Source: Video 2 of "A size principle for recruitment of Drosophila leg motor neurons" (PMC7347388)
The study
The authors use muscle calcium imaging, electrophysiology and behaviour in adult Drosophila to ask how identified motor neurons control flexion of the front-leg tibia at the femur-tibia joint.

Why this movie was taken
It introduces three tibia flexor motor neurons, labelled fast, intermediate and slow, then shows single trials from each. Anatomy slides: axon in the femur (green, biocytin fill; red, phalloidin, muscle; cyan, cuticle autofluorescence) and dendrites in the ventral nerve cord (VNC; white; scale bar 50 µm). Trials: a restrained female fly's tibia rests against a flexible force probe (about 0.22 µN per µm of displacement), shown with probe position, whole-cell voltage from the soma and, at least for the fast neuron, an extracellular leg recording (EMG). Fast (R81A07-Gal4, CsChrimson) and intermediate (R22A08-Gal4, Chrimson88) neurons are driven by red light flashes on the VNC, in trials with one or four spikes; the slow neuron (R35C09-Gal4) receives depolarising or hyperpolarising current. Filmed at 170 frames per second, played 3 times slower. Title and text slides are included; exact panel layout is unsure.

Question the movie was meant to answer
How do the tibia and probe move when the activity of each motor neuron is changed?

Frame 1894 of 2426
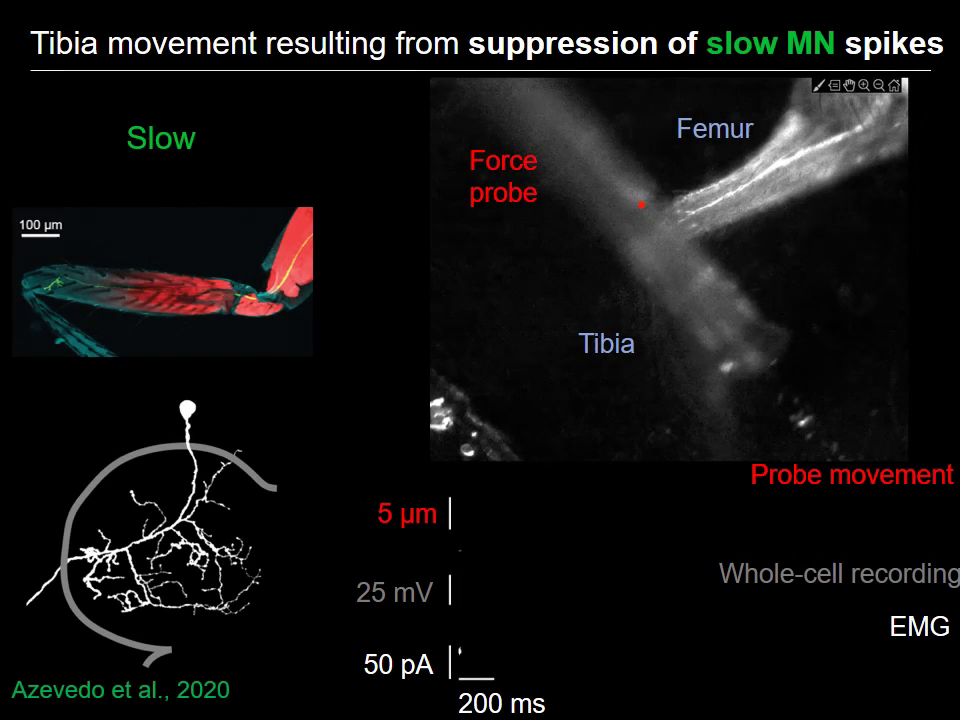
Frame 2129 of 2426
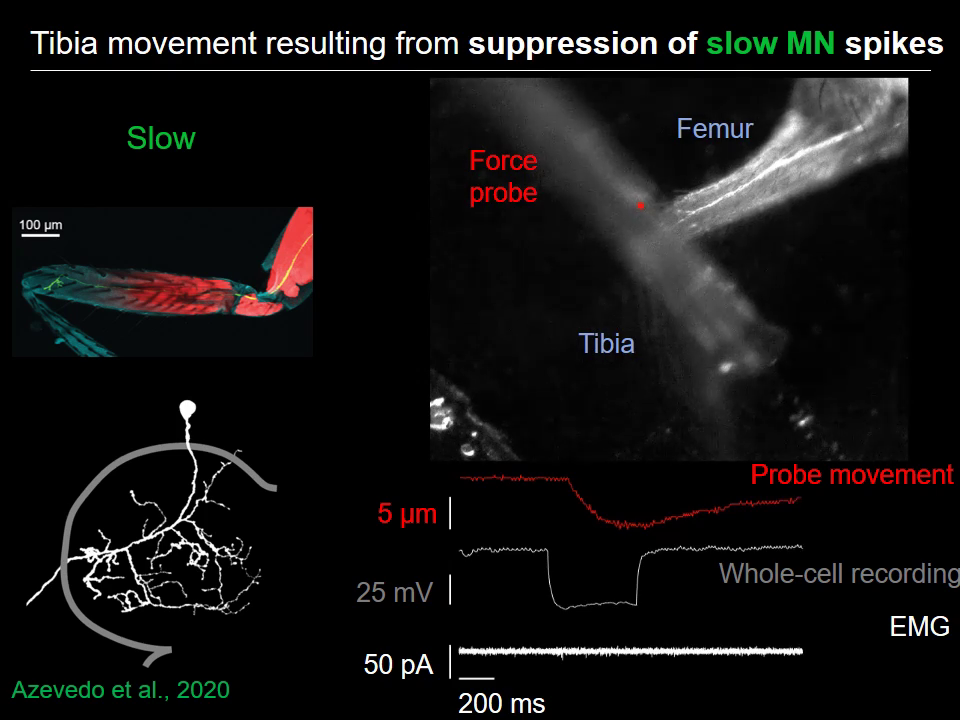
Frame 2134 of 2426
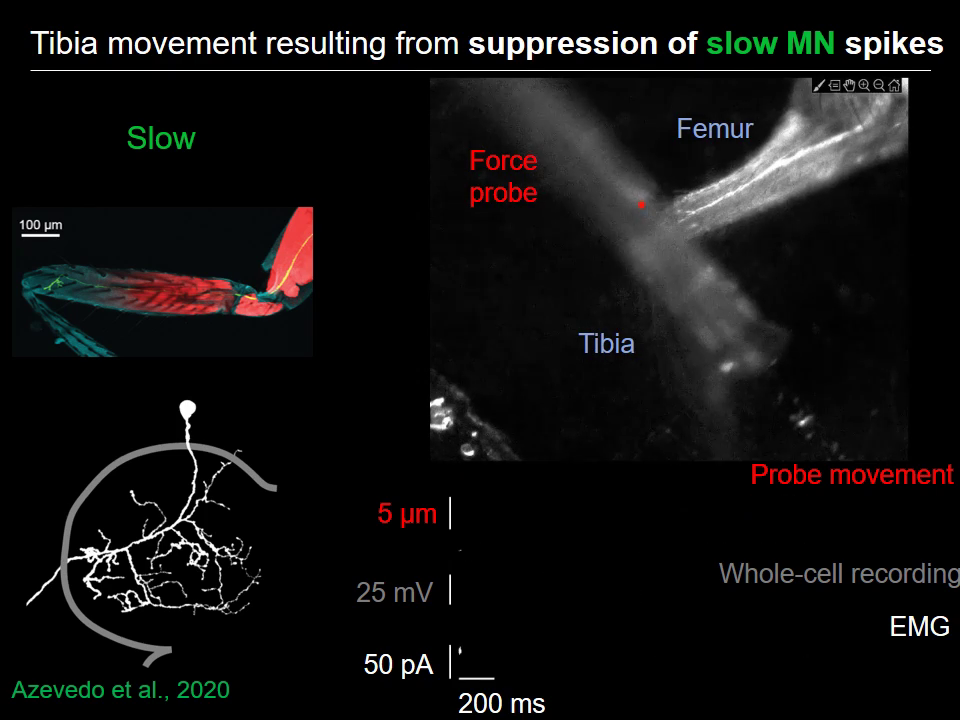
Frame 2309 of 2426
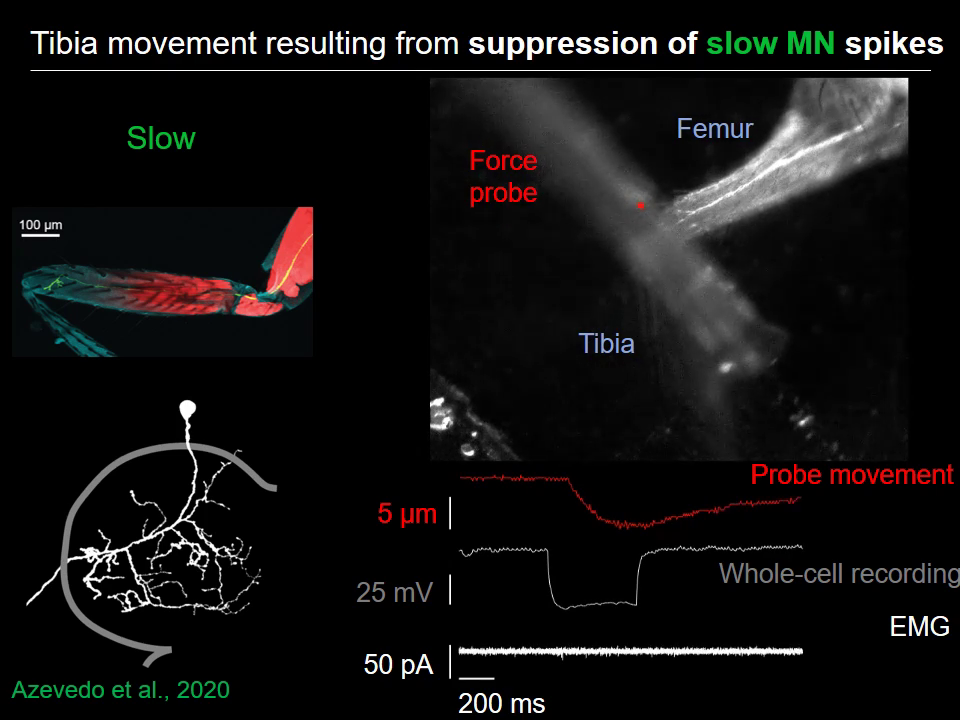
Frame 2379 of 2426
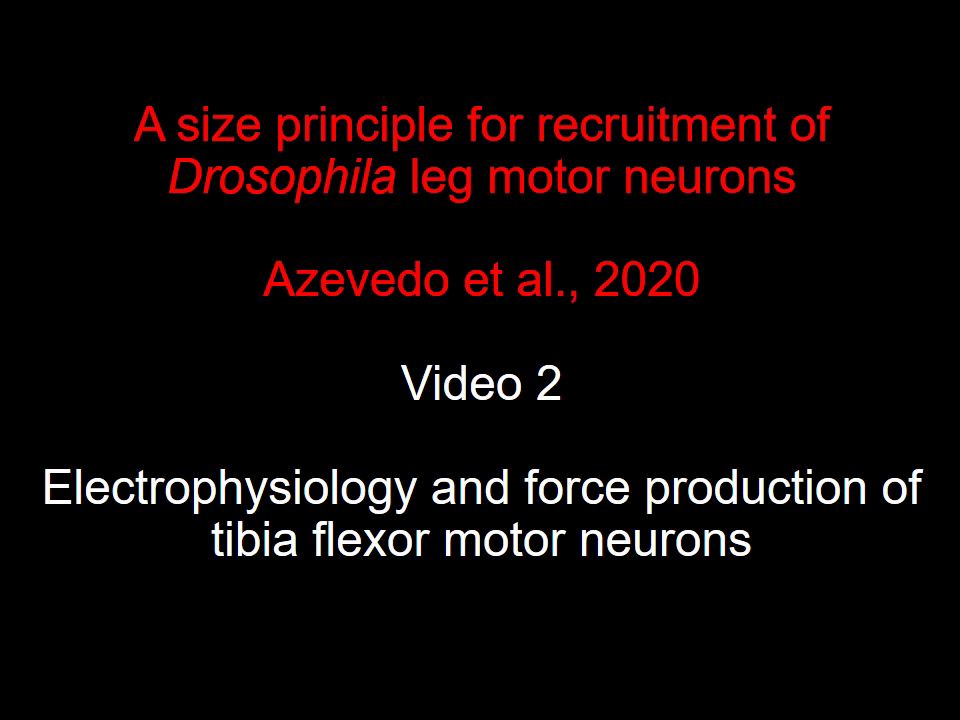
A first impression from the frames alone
Flexor tone falls quickly but rebuilds several times more slowly after the soma voltage has recovered. Seen: after a lag of about 110 ms, half of the drop takes about 90 ms. Regaining half takes around 700 ms and the probe is still about 3.5 µm short when the sweep ends, although the soma returned promptly to its resting level. Inference: resting tension may depend on firing history, through synaptic facilitation, slow calcium loading or a catch-like muscle state. A 500 ms pause would then leave a posture change that outlasts it. Slower firing after the step, or a shift in resting position, could produce the same curve because single spikes are not readable here. The second sweep is a replay and adds no independent evidence.

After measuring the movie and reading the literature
Fly leg tone drops fast, rebuilds slowly
In the one trial shown, silencing one slow leg motor neuron for half a second lost most of the leg's resting pull in about 0.3 s, and only half had returned 0.8 s after silencing ended; the source paper's Figure 4C already plots this for one example cell, together with the prompt return of firing.

What is not tested comes first: the cause. No junction potentials, muscle calcium, varied pause or longer sweep are available, and spikes cannot be read in the movie's trial. The count is one movie trial (its second sweep is a replay) and one example-cell average in Figure 4C, possibly the same cell.

The slow flexor motor neuron fires at rest and holds a small pull on the probe. Hyperpolarised for about half a second, the pull starts to fall after about 115 ms, with a time constant near 123 ms, to -7.4 µm. After release the soma is within 2 mV of rest in 80 ms, yet half the pull returns only at 817 ms and 3.6 µm are missing when the sweep ends. The leg itself moves this way: a bright spot and the edge of the tibia follow the trace (r 0.97-0.98), while the femur does not in x. The probe settles in milliseconds. The observation is confirmed for this trial.

The first reader could not exclude slow recovery of firing. Figure 4C does so for its example cell: at -50 pA the rate returns almost at once to about 45-50 spikes per second, while the averaged probe returns slowly and incompletely. So the source paper already plots the finding, although the passages I read do not discuss the rebuild. Nine slow neurons are counted there for loss of force, none for its rebuilding.

The likeliest cause is slow, non-linear activation of the muscle (60%, inferred). With resting input blocked, about 45 spikes per second builds only about 3 µm in 500 ms; the text says added slow spikes act gradually; two of three other distal flexors rise slowly and drop quickly, one of them helped by load. Locust muscle is likewise a non-linear low-pass system, and a fly study finds force decay near 100 ms.

Evidence against it: a fit ending at -3.2 µm beats full return; after the weakest MLA step force falls slowly; small offsets remain after some positive steps; and after a reflex pause the probe recovers much faster, though the whole pool may act there. A change in other motor neurons (18%) or true history dependence (12%) therefore stays open.

One small correction: about 100 ms, given in the text as time to maximal effect, is the lag in this trial; 90% takes 320 ms.

Verdict: real, ordinary in kind, already plotted in the source; low interest.

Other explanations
Probabilities are for main cause.
1. Other flexor or extensor neurons change, or resting position shifts: 18%. For: named by the paper for the slow fall; better fit to a lower level. Against: passive extension excites flexor neurons, which should speed recovery; the EMG shows no obvious units but cannot see slow spikes. No paired recording during this step was found, so untested.
2. True history dependence (facilitation, catch-like state): 12%. For: lasting offsets after both step directions and slow decay while low-rate firing continues. Against: one slow rebuild after a reset gives two transient tensions at one rate with no memory; sweeps are too short to show two steady tensions.
3. Resting firing recovers slowly: 4%. Against: Figure 4C, soma back by 150 ms. Not measured in the movie's own trial.
4. Passive creep of joint or probe contact: 4%. Against: fast and intermediate twitches return within tens of ms; probe tau 2.5 ms. Creep after a 0.5 s hold was not tested.
5. Tracking or display artefact: 1%. Against: image tracking.

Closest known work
PMC7347388 (opened): nearest; the same experiment, plotted as a trial average in Figure 4C. What is left as new is only the numbers from one trial and the note that a lower end point fits better.
PMC6812852 (opened, passages): locust leg extensor force is a non-linear low-pass function of spikes, with frequency-dependent rise and decay. Same: rate-dependent slow build-up. Differs: isometric locust extensor, trains from rest, no pause in tonic firing.
PMC12324252 (opened, passages): silencing fly leg motor neurons gives a fall consistent with active force decaying at about 100 ms, close to 123 ms here. Differs: loss, not rebuilding, in the passages read.
PMC4108845 (opened, passages): review; slow arthropod fibres have time constants of tens to over 100 ms, leave residual tension, and some show catch-like tension. Differs: not fly flexor.
PMC3823925, PMC3838373: seen in search only, not opened; insect slow and fast muscle fibre models.

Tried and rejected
First digitisation took in text labels and a wrong scale bar; redone in a check. Phase correlation is attenuated by fixed background, so it is used only for shape; spot and edge tracking replaced it. Red-dot tracking missed the dot. Spikes cannot be counted from the soma ripple reliably at about 5.7 ms per displayed pixel, so not attempted. Sweep 2 rejected as a replicate. Video 7 and Video 1 rejected as tests: no slow-neuron pause with a probe. Figure 6 supplement 2 rejected as a matched control because of likely pool-wide drive, but it is reported as evidence against. Figure 4C values are read by eye from the image, not digitised.

